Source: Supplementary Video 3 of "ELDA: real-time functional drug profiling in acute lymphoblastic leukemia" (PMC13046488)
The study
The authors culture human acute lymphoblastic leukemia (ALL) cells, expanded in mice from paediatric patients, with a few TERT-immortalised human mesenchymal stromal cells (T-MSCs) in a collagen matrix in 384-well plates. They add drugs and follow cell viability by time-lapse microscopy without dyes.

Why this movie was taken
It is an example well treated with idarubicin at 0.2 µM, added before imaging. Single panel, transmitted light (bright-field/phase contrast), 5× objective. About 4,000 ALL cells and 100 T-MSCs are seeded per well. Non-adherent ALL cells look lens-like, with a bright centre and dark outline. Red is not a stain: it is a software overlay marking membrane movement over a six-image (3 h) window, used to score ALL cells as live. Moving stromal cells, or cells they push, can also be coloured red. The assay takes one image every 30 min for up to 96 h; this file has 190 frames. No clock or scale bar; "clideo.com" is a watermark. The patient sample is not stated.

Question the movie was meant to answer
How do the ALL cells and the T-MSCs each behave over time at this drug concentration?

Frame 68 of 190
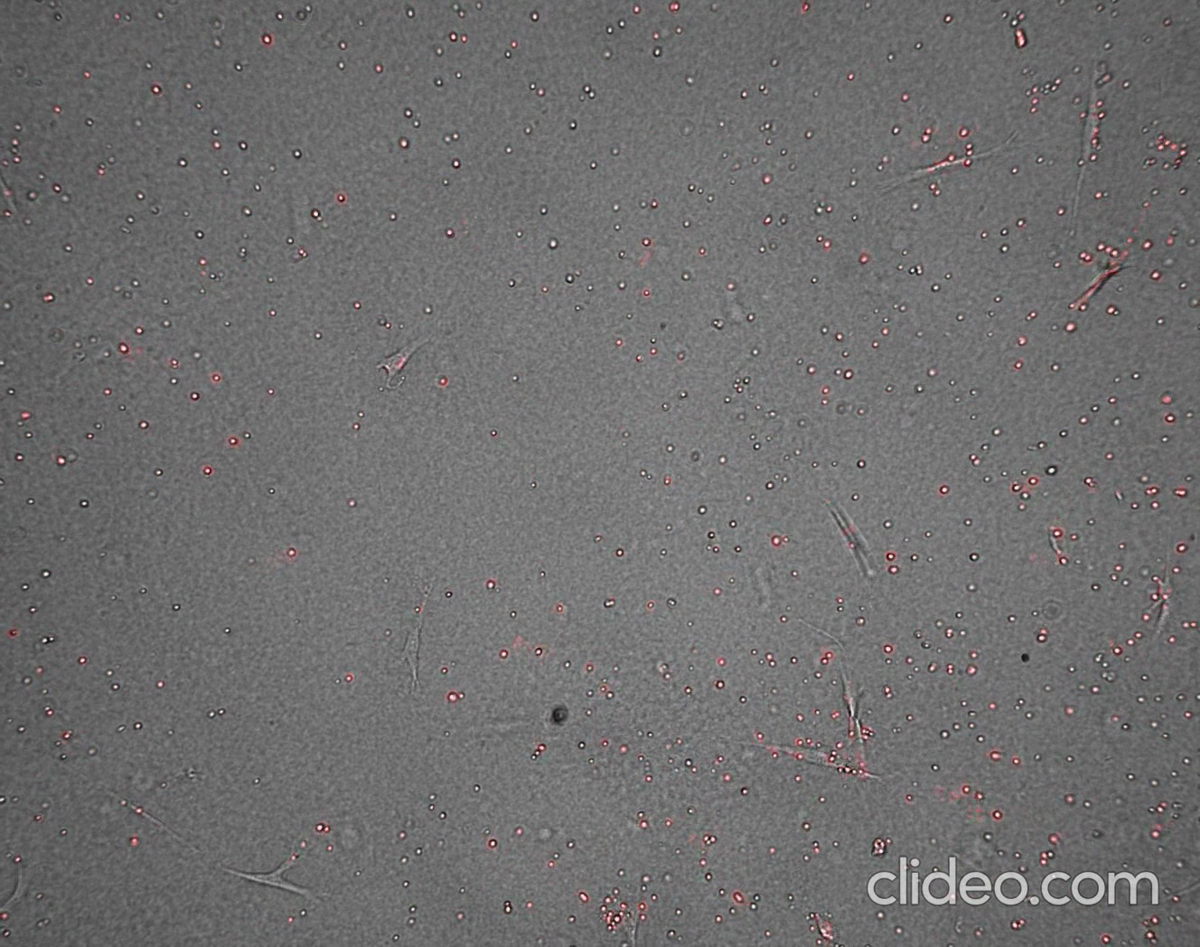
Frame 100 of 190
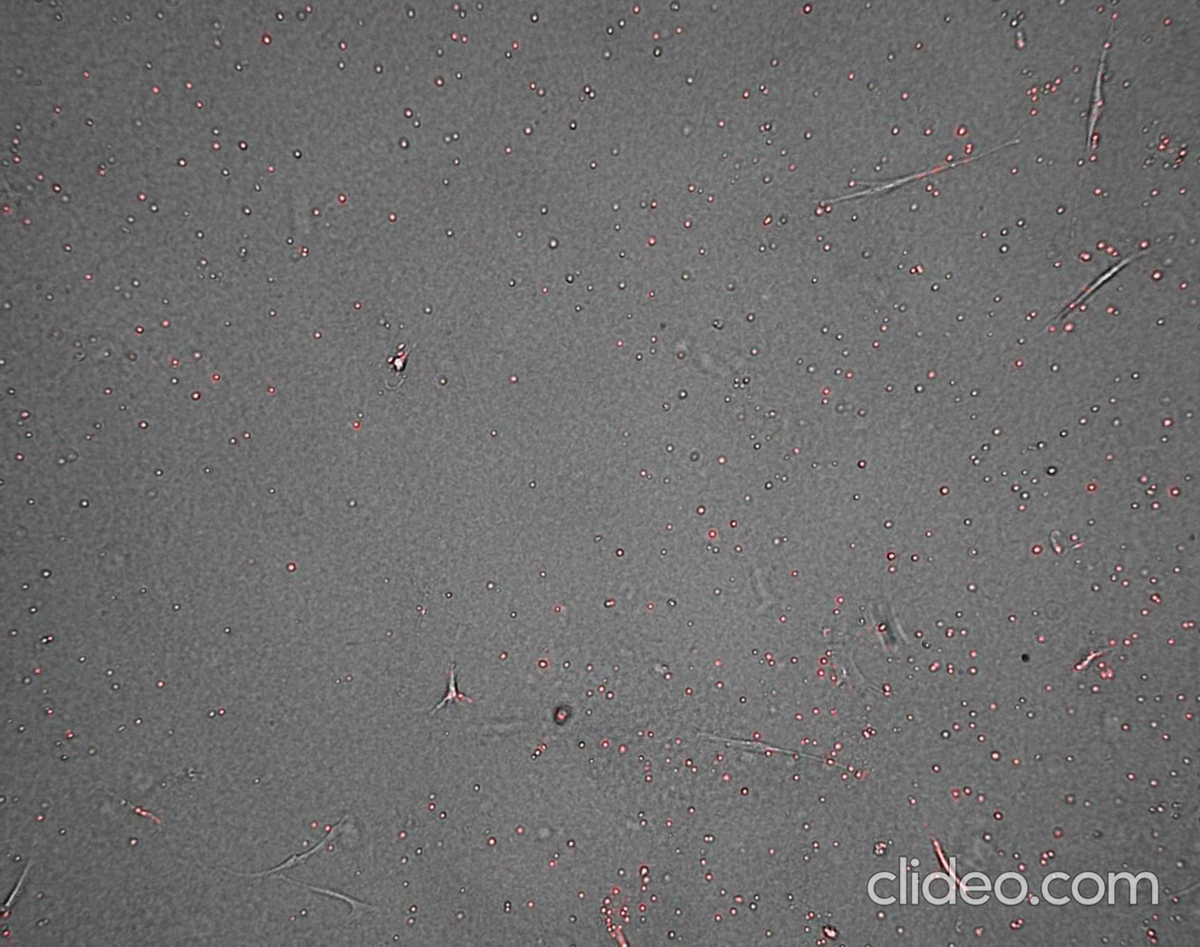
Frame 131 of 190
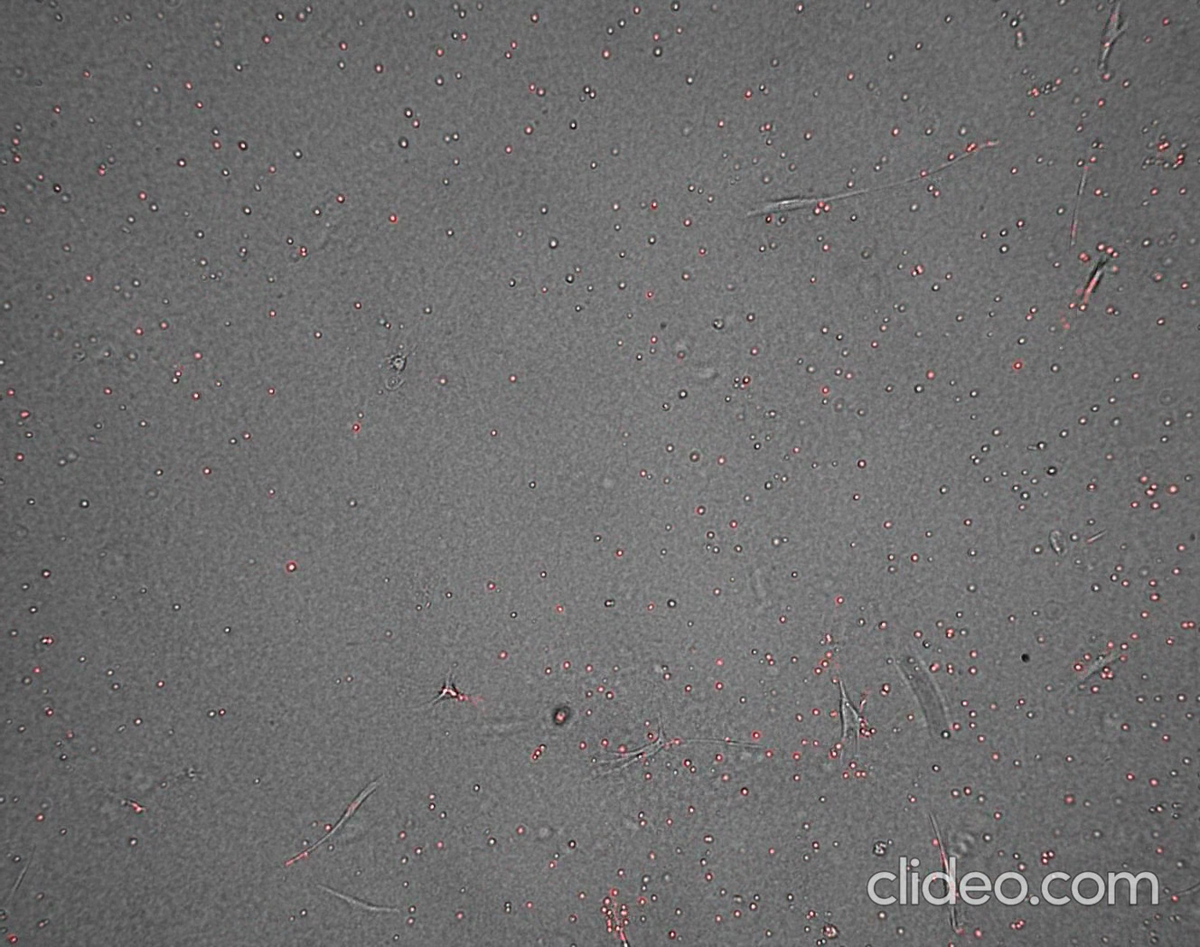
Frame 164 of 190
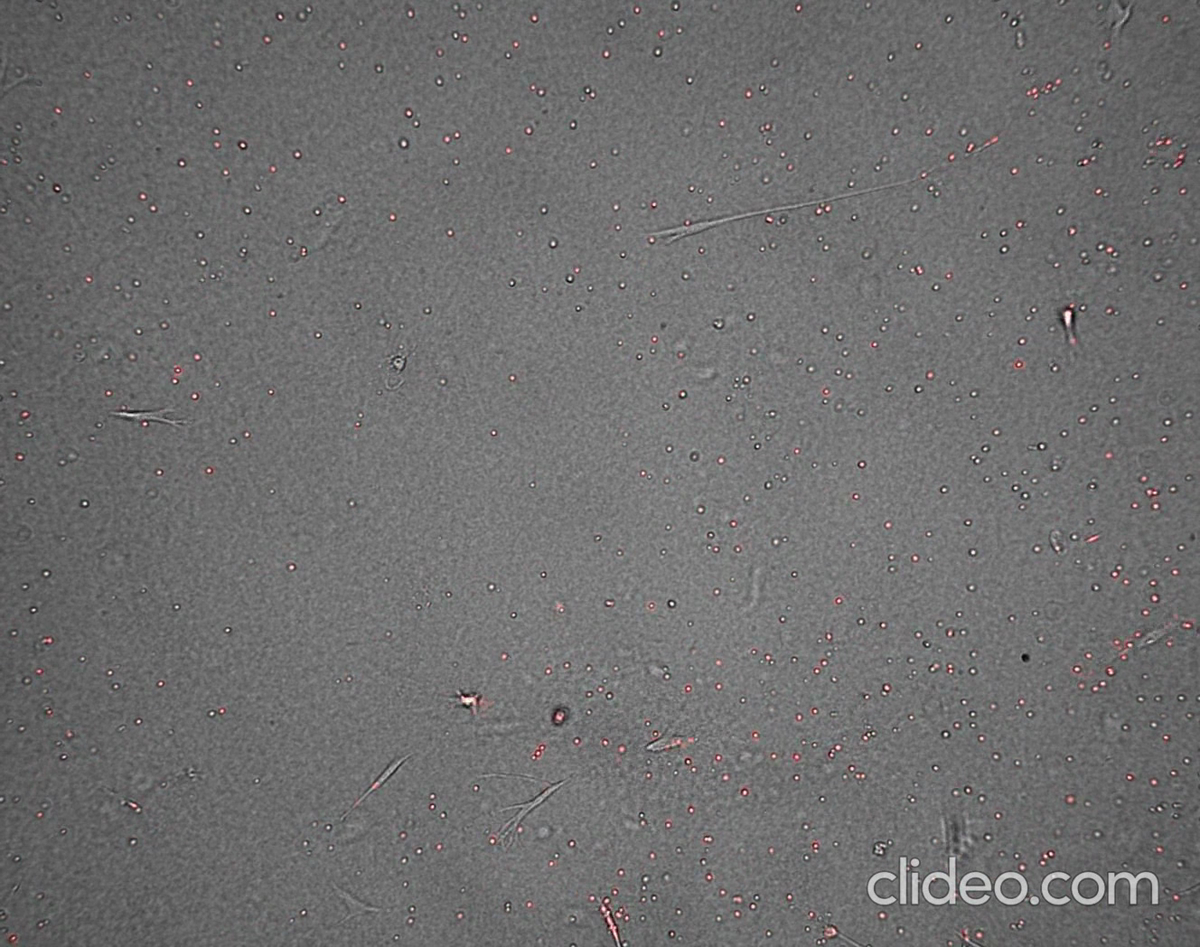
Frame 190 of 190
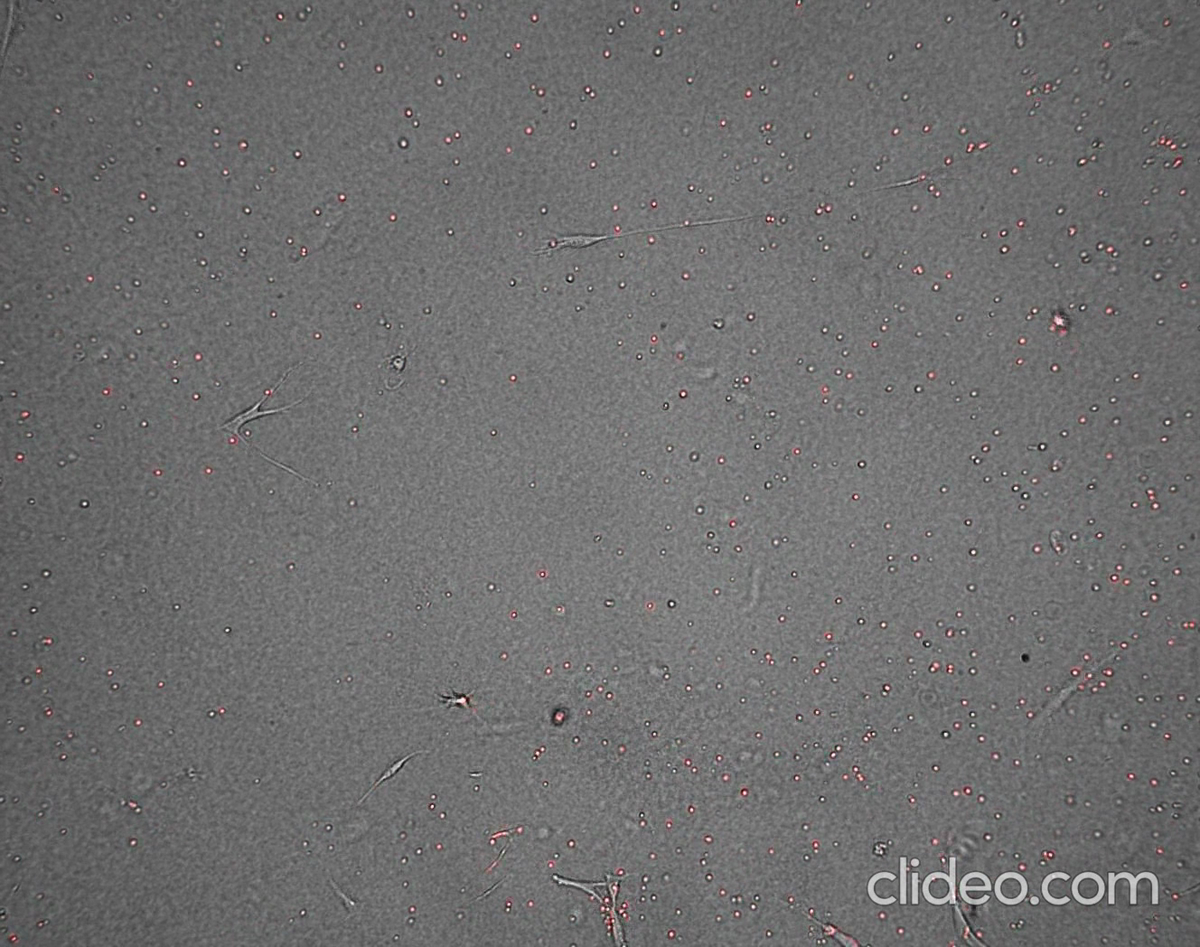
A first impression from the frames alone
A T-MSC appears to shuttle back and forth along one diagonal track, with overlay-bearing lymphoblasts along it. Seen: a stromal body lies at the lymphoblast group around frames 87-103, out at the edge around 109-119, back by 125-131, out at 136-146, back at 152-163, out at 164-173 and back at 179-190. The last returns are roughly 27 frames (about 13 h) apart in the sampled images. Lymphoblasts along this path keep the motion overlay to the end, while a group just above them is mostly unmarked. Known: migrating mesenchymal cells align and soften or bore collagen, and cells confined to one-dimensional tracks can reverse polarity. Inference: the T-MSC may have made a reusable matrix track with recurring polarity reversal, and its repeated passage may supply the overlay that is scored as lymphoblast life. The notes treat these positions as separate episodes. Two cells taking turns at the same place is the main alternative.

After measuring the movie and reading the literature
Stromal cell paces one path among leukaemia cells
In one drug-treated leukaemia culture, one supporting (stromal) cell moved in and out along the same short stretch about every 14 hours, and leukaemia cells beside its path kept the "alive" colour more often than those slightly further away, though the colour hardly rose and fell with its visits.

What was not shown comes first. No track in the gel can be seen, no dye says which leukaemia cells are alive, no other stromal cell was tracked, and no random-walk null was run. The test that the first reader set for the overlay, that it should rise with each passage, largely failed: 4 of 17 cells with shift-p below 0.05, 5 of 17 negative, mean correlation 0.10.

The movement itself is real. One elongated stromal cell was followed through seven transits, four inward and three outward, between frames 84 and 180. A kymograph shows inward crossings at frames 87, 125, 152 and 178, about 13-19 h apart at the stated 30 min per image. Drift is at most 0.1 px. Two cells taking turns is unlikely but not excluded, because the cell reaches the frame edge.

It is not a single track. The inner stem is retraced; the outer end forks. The stem was in use early in the movie. The inner turning point advances late, but the outer one does not clearly do so and the intervals do not lengthen. Epithelial cells bouncing inside their own footprint on printed lines do both. Self-made path memory is therefore possible but untested; attraction to the lymphoblast group, ordinary reversals or a pre-existing guide would do as well.

Leukaemia cells beside the path differ from those just outside: 18 of 24 within 24 px are marked late in the movie, against 5 of 32 at 24-70 px. The path and bins were chosen after viewing. Some of these cells are probably tugged: 24 of 26 tracks step more with the stromal cell near, against 11 of 37 off-path. That measure is weakened by duplicate tracks, tracker jumps and the stromal cell's own texture; tracks without large jumps show only weak coupling at a distance (median 0.14). Most marked cells stay marked between visits, longer than the six-image window in the Methods. Live, stroma-associated cells explain this at least as well as repeated pulling.

The authors already warn that motile stromal cells displace dead leukaemia cells and raise apparent viability, show it at 800 and 2,000 MSCs, and state minimal interference at 100. Field-wide, swept areas are not significantly richer in marked cells (p=0.09), which agrees with them. No repeat was confirmed in the three other movies, but that scan was weak.

Verdict: a well-seen single-cell shuttle, one new case of a known kind, with its cause and its effect on the viability score both open.

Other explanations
1) Two T-MSCs taking turns: for, the cell touches the frame edge when out; against, never two bodies on the path and part of the body stays in view in the outer frames I inspected. 0.1.
2) A pre-existing guide (collagen seam, stiffness boundary): for, the stem is already used in frames 8-44; against, the outer end forks. As cause of the reversals 0.3.
3) Attraction to the lymphoblast group, or ordinary undirected reversals of a slow elongated cell: for, it dwells in the group and there are few cycles; no null was run. 0.45.
4) Path lymphoblasts are alive, perhaps because live ones attach to or are protected by stroma: for, marks persist between visits; against, some move with the T-MSC. No dye. Main cause 0.4; mixed or undecidable 0.25.
5) Overlay memory bridging the visits: the Methods give a six-image window, shorter than absences of over 10 frames. My own lag test (peak at 0 to 1, but broad, 0.41-0.50 over lags -8 to +8) does not bound it independently. 0.1.
6) Drift or video artefact: excluded.

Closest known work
Nearest opened: PMC8257581 (passages). Isolated MDCK cells on printed 1D fibronectin lines oscillate, bouncing at the edge of their own footprint, with period and amplitude growing and periods up to 20 h. Same: reversal and path reuse. Differs: printed track, epithelial, many cells, footprint proven; here one human MSC with no printed track, no visible growth in period, footprint unseen.
PMC13046488 (source, opened): same overlay confound, mainly at high MSC number; no local analysis.
Abstract only, not opened: PMC10431708 (fibroblasts leave tracks that guide cancer cells), PMC7552779 (fibronectin tracks in 3D fibrin used by other cells), PMC7349263 (motility of drug-treated ALL cells). None describes an MSC shuttling in its abstract. A remembered zyxin/HT1080 3D oscillation paper was searched for and not found, so untested.
Left as new: only a single-cell example in this co-culture, and a local count of marked cells beside its path.

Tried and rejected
Strict clock: not established, about 3.5 cycles and no null. Single line end to end: rejected, fork. Passage-locked overlay: not supported, 4 of 17 cells with shift-p <0.05 and 5 of 17 negative. Early re-marking on T-MSC return: of six boxes, two rise from about frame 72, before arrival at 84-87; three show nothing; one falls and then recovers partly; not used. Field-wide bias: swept areas near T-MSC-like texture have 61 of 212 marked versus 189 of 818 elsewhere (p=0.09); for frames 84-190, 70 of 243 versus 180 of 787 (p=0.07); shifted masks average 0.24 and reach 0.34, above the real 0.29. First blob detector too loose (3,454 hits), replaced. Second shuttler near (780,756): looked like different T-MSCs sharing a line, not claimed.

